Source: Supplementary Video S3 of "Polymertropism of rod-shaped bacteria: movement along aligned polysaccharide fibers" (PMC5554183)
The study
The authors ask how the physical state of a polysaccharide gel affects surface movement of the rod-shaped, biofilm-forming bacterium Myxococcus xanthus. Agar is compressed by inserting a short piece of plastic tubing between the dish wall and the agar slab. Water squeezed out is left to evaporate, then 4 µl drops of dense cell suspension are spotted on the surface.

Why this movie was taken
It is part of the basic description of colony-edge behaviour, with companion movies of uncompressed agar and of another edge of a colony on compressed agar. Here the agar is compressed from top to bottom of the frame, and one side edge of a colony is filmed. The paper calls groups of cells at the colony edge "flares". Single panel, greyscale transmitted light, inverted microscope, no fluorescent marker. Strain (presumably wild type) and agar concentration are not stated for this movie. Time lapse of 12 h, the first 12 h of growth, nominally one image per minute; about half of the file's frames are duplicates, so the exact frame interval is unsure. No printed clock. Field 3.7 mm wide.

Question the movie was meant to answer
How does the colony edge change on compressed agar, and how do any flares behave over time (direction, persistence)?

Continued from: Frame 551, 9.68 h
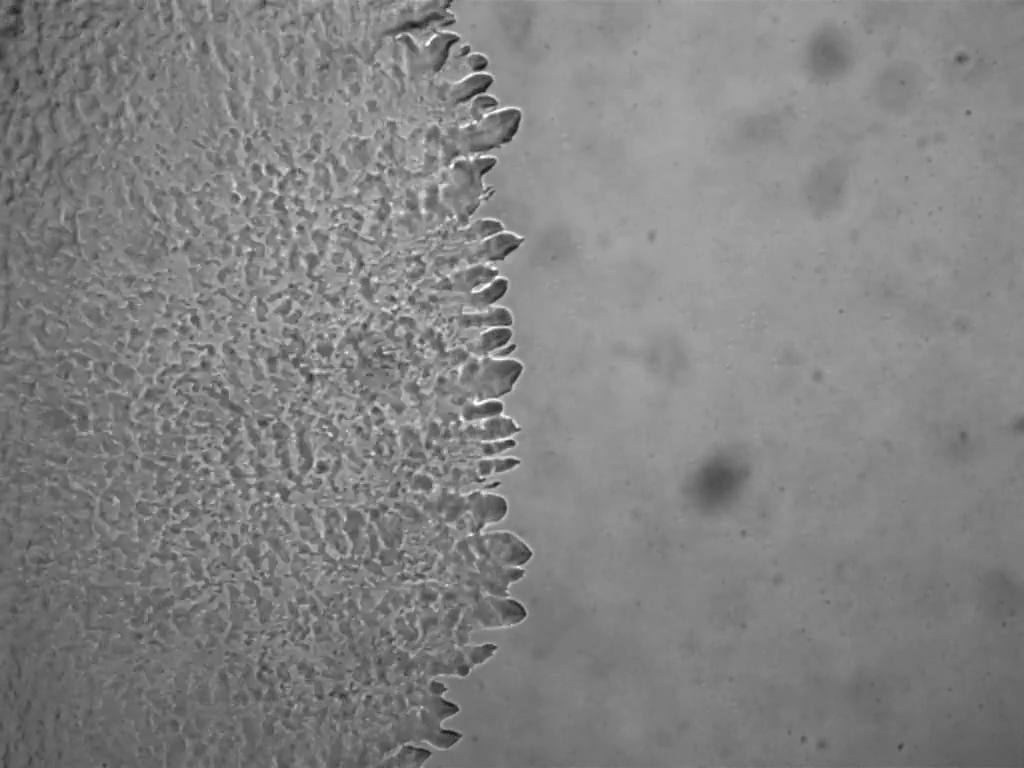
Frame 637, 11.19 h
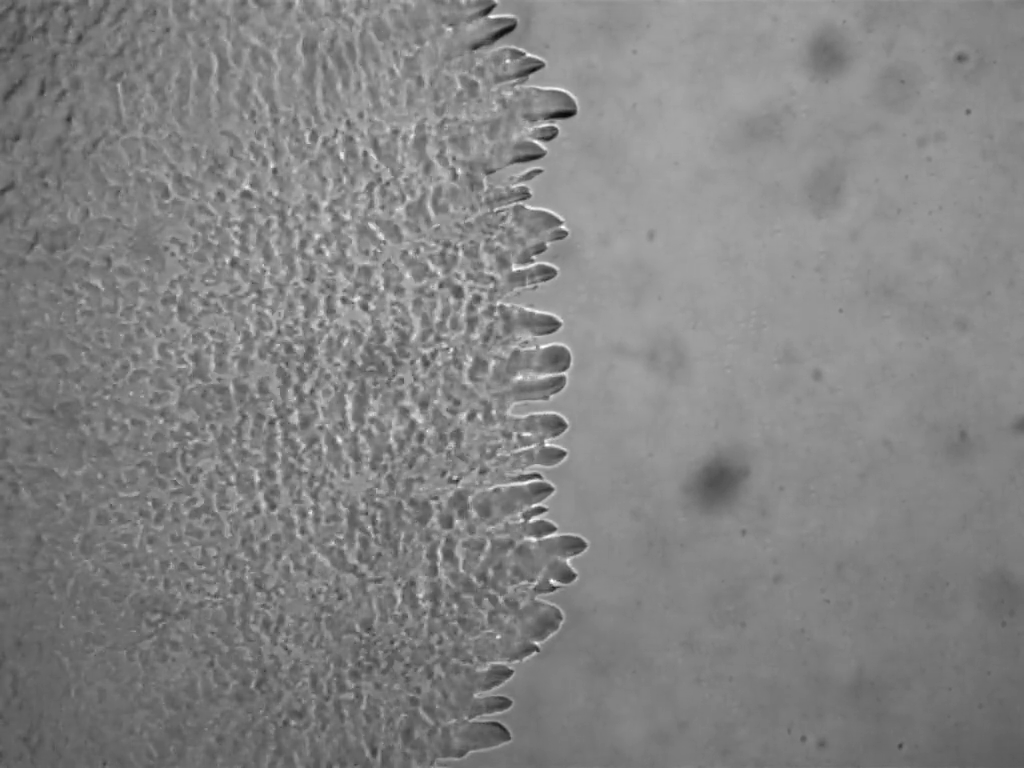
The cells keep the whole edge moving at right angles to the compression, at a nearly constant 2 µm per minute, while rippling behind it regains strength. The upper-flank flare gained about 200 µm, somewhat faster in the second half, with under 40 µm of sideways drift. Groups still divide: a narrower finger separated along the side of a broad mid-edge flare and now runs parallel to it, and the leading lower-flank lobe split into two points. Cohesion is therefore loose, but daughter groups keep the common heading, as expected if stressed agar guides them all.

The ripples lapsed in mid-edge and behind the upper flank between about 9.7 and 10.3 h, but continued behind the lower flank. They then recovered along the whole edge, and from about 10.6 h formed repeated rows, mostly 75-95 µm apart, elongated along the compression axis. Their crests move outward and inward at about 9-11 µm per minute and recur every 8-9 minutes. Outward-aligned cells probably reverse as opposing crests meet, so each shuttles over a short distance. The ripple axis tilts slightly toward the upper flank, as many flares do, so both probably follow one local grain in the agar.

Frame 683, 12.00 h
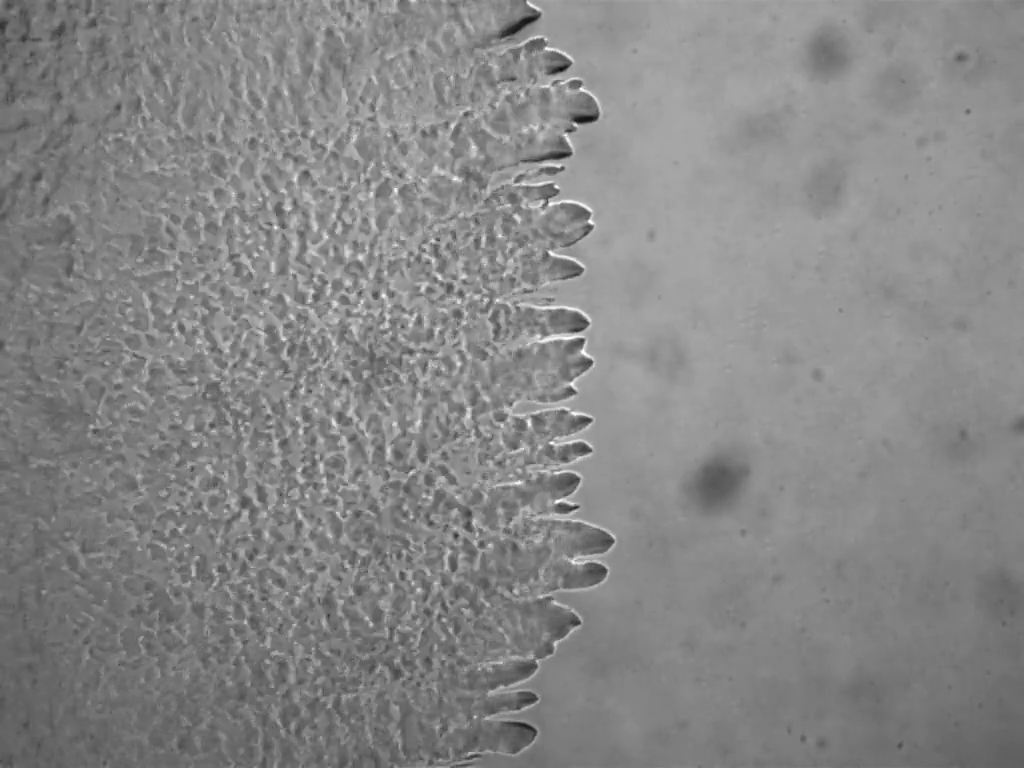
The cells keep the front moving at right angles to the compression, at about 1.7-2 µm per minute, while neighbouring flares fuse and divide. The finger I described as separating in mid-edge rejoined its broad neighbour by about 11.45 h, and their shared blunt front then broke into several points; that split was temporary. The paired tips just above fused into one rounded head. On the lower flank the opposite happened, as the two-pointed lobe deepened into two parallel flares, the leading one gaining about 100 µm. Contact through pili and exopolysaccharide probably joins groups, while local differences in cell supply or alignment divide them.

Behind the edge the ripples persist to the end, with crests still crossing about every 8-9 minutes along both flanks and mid-edge. Their rows shift and shorten, so by 12 h much of the layer looks like a rounder mesh at any one moment. That mesh is probably what overlapping, short crests look like, rather than a loss of movement.

Over these 12 h, heading outlasts any individual flare, as expected if the stressed agar, rather than group identity, sets the axis of travel.

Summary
*Myxococcus xanthus* spreads by gliding in groups. In other work, type IV pili, exopolysaccharide and substrate adhesions drive this, polarity reversals set each cell's direction, and the response to compression depends on adventurous motility (PMC4183962). None of these is resolved here.

The colony began as a smooth drop edge. By 0.25-0.39 h cells were leaving as small flares, which reached 100-150 µm by about 1.1 h, many at right angles to the compression. Until about 4 h these early groups were unstable: several rounded, stalled and backed up 15-100 µm or more, and most rejoined the colony. Meanwhile clumps moved outward and packed into a thick rim. From about 4 h the rim broke into many narrow flares and the whole front surged at about 4-5 µm per minute. It slowed to about 3 after 5 h and 2-2.5 from 6 h. Flares fused and split while followers filled in behind. From about 8 h the layer behind the front rippled, with crests crossing in both directions every 8-9 minutes. By 12 h the mid-edge front lay about 1.4 mm beyond the drop boundary.

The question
The edge changes from a smooth arc (0.00 h) to thin, unstable flares (1.16 h), a packed rim with two detached balls (4.01 h), and then a front of thick flares (7.53 and 12.00 h). Early flares hook, tilt or reverse. Later ones keep their heading near right angles to the compression for hours, although individual flares keep merging and dividing. What persists is the axis of travel, rather than the group.

The companion movies tie this to compression. On uncompressed agar the side edge stays smooth until about 3 h, then grows irregular flares that point in many directions, and its margin gains only about 0.65 mm in 12 h. On compressed agar, the edge facing the compression gains about 0.5 mm, and its few flares run sideways along the margin. These are single movies of each condition, and speeds depend on uncertain frame timing.

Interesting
1. The front flattened: both flanks advanced about as far as mid-edge, so the arc moved along one axis instead of spreading radially. Aligned polymer may guide cells even where the margin slopes. I am confident of the pattern and of its link to compression, less of the mechanism. Test: rotate or release the compression midway and image polymer alignment by birefringence.

2. Isolated groups often rounded, then stalled or reversed, and one resumed travel after contact with the colony, whereas connected heads kept pace whatever their shape. Contact may restore cell alignment, or drain liquid that holds the ball round. Confidence is moderate for the association, low for the mechanism. Test: track sparsely labelled cells in balls, compare pilus and *frz* mutants, and vary surface moisture.

3. The layer behind the front ripples. Crests about 70-105 µm apart travel outward and inward at about 9-11 µm per minute, faintly in mid-edge from about 7.2 h, strongly from 8-8.3 h to the end, with a partial lapse near 10 h. The spacing and period resemble predatory ripples elsewhere (about 70 µm, reversals near 8 minutes; PMC3459850). In one survey wild-type swarms rippled only on prey (PMC8570273), no prey is mentioned here, and the same measurement finds no such rhythm at the uncompressed edge. Compression may promote rippling by aligning cells along one axis. Confidence is high that crests travel, low for this cause. Test: image every 20 seconds with sparsely labelled cells, with and without compression, in wild type and reversal mutants.

